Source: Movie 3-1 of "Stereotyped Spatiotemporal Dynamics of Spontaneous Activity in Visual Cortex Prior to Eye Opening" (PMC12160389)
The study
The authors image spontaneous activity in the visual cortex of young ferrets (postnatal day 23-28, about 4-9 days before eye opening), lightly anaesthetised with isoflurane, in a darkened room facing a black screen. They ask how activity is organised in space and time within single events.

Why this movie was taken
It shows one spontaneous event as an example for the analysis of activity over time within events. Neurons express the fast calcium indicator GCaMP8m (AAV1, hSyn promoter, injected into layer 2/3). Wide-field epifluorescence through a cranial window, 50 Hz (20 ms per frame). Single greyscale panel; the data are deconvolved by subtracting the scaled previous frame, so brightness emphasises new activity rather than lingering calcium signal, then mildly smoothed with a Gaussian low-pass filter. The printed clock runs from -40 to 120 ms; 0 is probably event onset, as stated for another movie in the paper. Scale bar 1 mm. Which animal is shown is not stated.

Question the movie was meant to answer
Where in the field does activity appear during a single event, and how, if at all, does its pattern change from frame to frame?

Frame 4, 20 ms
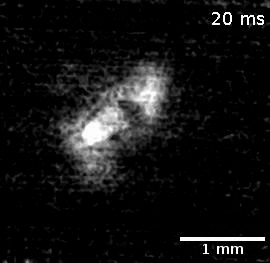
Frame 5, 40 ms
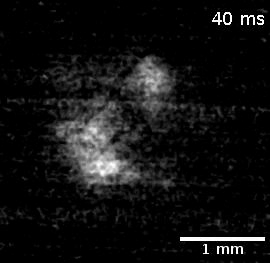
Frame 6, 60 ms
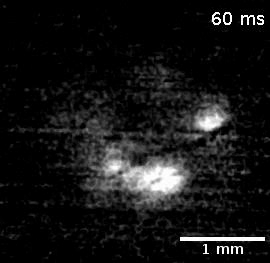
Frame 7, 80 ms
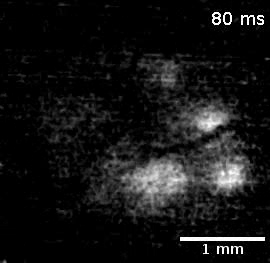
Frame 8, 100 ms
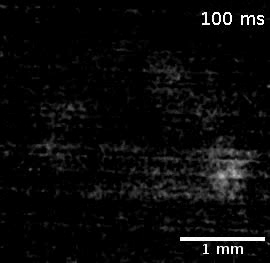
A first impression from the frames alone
Strongest firing travels part-way round a quiet core, like a rotating sequence. Seen: around the dim middle zone, the strongest site moves from the group dominant at 20 ms, to its flank at 40 ms, to the large group at 60 ms, to the third group at 80-100 ms. With the starting group placed first, this is a turn in one sense of more than half a circle. A weak patch near the start fires again at 80 ms. The middle zone never becomes a strong patch in the frames shown. The notes describe this as a path that reverses direction; a curved path around a core describes the same data with fewer turns. The compact group, igniting at 60 ms ahead of its place in the sequence, does not fit a simple rotation. Established: rotating and spiral waves occur in other cortical preparations. Inference: the core could be a domain held down by surround inhibition from the active ring, or cortex that is refractory. It could also be poorly labelled or lie under a vessel.

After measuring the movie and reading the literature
Apparent rotation is better described as a wave
In one burst of activity in a young ferret's visual cortex, the active patches light up along a curve around a quiet spot, but a wave crossing the field fits the timing of this burst better than a rotation, and the quiet spot fires strongly in one other burst.

The tests that would settle this, phase maps on raw fluorescence and all events of the animal, cannot be run from the published clips. What follows concerns one event, with 11 others for context.

The first reader saw the sequence correctly. Activity starts at upper middle, is strongest on the left at 20 ms, on its lower flank at 40 ms, in the large lower group at 60 ms and at lower right by 80-100 ms, while a central zone stays dim. The mean angle of activity advances counter-clockwise from 159 to 324 degrees between 20 and 100 ms. The centre is dim rather than silent, reaching about a fifth of the ring maximum at 20 ms.

Rotation is not the better description of this event. It follows one arm and sets aside the compact patch, which lights on the other side at 60 ms. A straight wavefront going to lower right at about 25 mm/s explains 78-87% of onset-time variance; rotation about the dim zone explains 67-77%, or 72-84% with a free centre. The straight wave wins in six of six timing measures, against all 72 rotation centres, and in predicting each of six patches from the others; for the compact patch its error is 9 ms against 58 ms. A synthetic rotation on the same footprint is recognised as rotation, so the test could have found one. Against this, rotation also beats shuffled frame order, the margin over a free-centre rotation is small, and there are only five or six time points. A curved front remains possible.

Two other movies show the same field. The centre is dim in 10 of 11 other events but fires strongly in one, so missing label or a covering vessel is not the general cause. Why it usually stays out is untested; lateral inhibition, proposed for this tissue, is only an inference. Those events do not support a general straight-wave claim: rotation is numerically ahead in 7 of 11 and the better sense is counter-clockwise in 10 of 11. Most of these fits are weak and not significant, and the events are author-chosen and partly clustered. A preferred travel direction, reported for the likely animal (Table 2), could give the same bias.

The paper presents this movie as linear wave-like, plots arc-shaped onset maps for other events and mean sequences curving round the same centre, and says a spiral analysis would probably be inconclusive. All six figures were viewed. The finding is real as a description, with an interpretation that this event does not support, and it is largely covered by the source.

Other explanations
1. Rotating or spiral wave round a core (about 7%). For: mean angle advances 165 degrees from 20 to 100 ms; rotation beats frame permutation in this event (p 0.000-0.005); rotation is numerically above plane in 7 of 11 other events and counter-clockwise is the better sense in 10 of 11. Against: plane wins every test in this event; no full turn; the compact patch ignites on the opposite arm; most other fits are weak and not significant, the rotation model has the extra free cut angle, and the 11 events are author-chosen, with two clusters of similar events, so they are not independent.
2. Stereotyped module sequence, neither plane nor rotation (about 13%). For: discrete jumps; repeated motifs in this field. Against: a plane explains most timing here.
3. Counter-clockwise bias as a by-product of a preferred travel direction along a curved footprint. Table 2 gives F335, the likely animal, a significant axis and direction bias for linear waves. Plausible, not tested.
4. Dim zone is vessel or unlabelled. Against: peak grey 241-250 there in 1 of 11 events. A thin vessel does cut a dark line to its right.
5. Dim zone refractory. Not testable before -40 ms; no firing there at -20 or 0 ms beyond grey 0-5.
6. Dim zone actively inhibited. Compatible with a check, not measured.

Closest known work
Nearest opened: PMC12160389 (source). Same movie and field; reports linear waves, complex repeated sequences, arc-shaped onset maps, and says a spiral analysis would likely be inconclusive. Left as new: only the direct plane-against-rotation comparison for this event, and the count that the centre joins 1 of 11 other shown events.
PMC11109213 (passages opened): juvenile ferret cortex before eye opening; modular patterns from effective local excitation and lateral suppression. Could explain silent zones between active ones; the passages read do not treat rotation.
PMC8654369 (abstract only): inhibitory networks in developing ferret visual cortex are modular too.
PMC6682636 (abstract only): neural-field model in which rotating and travelling waves can coexist.
Huang et al. 2010, cortical spiral waves: cited by the source; not found by search, not opened.

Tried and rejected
First script failed on a missing module. Rotation with 72 centres, many cut angles and several timing measures never beat the plane in this event. Frame permutation alone does not separate the models (both significant), hence synthetic controls and leave-one-patch-out.
My first draft said other events turn in differing senses with no repeatable rotation; a check corrects this. Results against my reading: at threshold 60 rotation is numerically above plane in 7 of 11 other events (1-1 events 1 and 3; 4-1 at 19, 121, 135, 156 and 81 min), by 0.01-0.22; at threshold 45 Movie 1-1 events 1 and 3 have rotation p 0.04 and 0.00; at threshold 90 rotation p is 0.03 for 4-1 121 min (5 frames, plane still higher, 0.73 against 0.66) and 0.00 for 19 and 156 min (3 frames, 5 permutations each). No correction for multiple tests. The plane is significant (p 0.05 or less) at threshold 60 in only about 3 of 11 others. Registration failed for two sparse events (19 and 135 min). Displays are scaled 8-bit deconvolved data; grey levels are compared only as dim against strong.

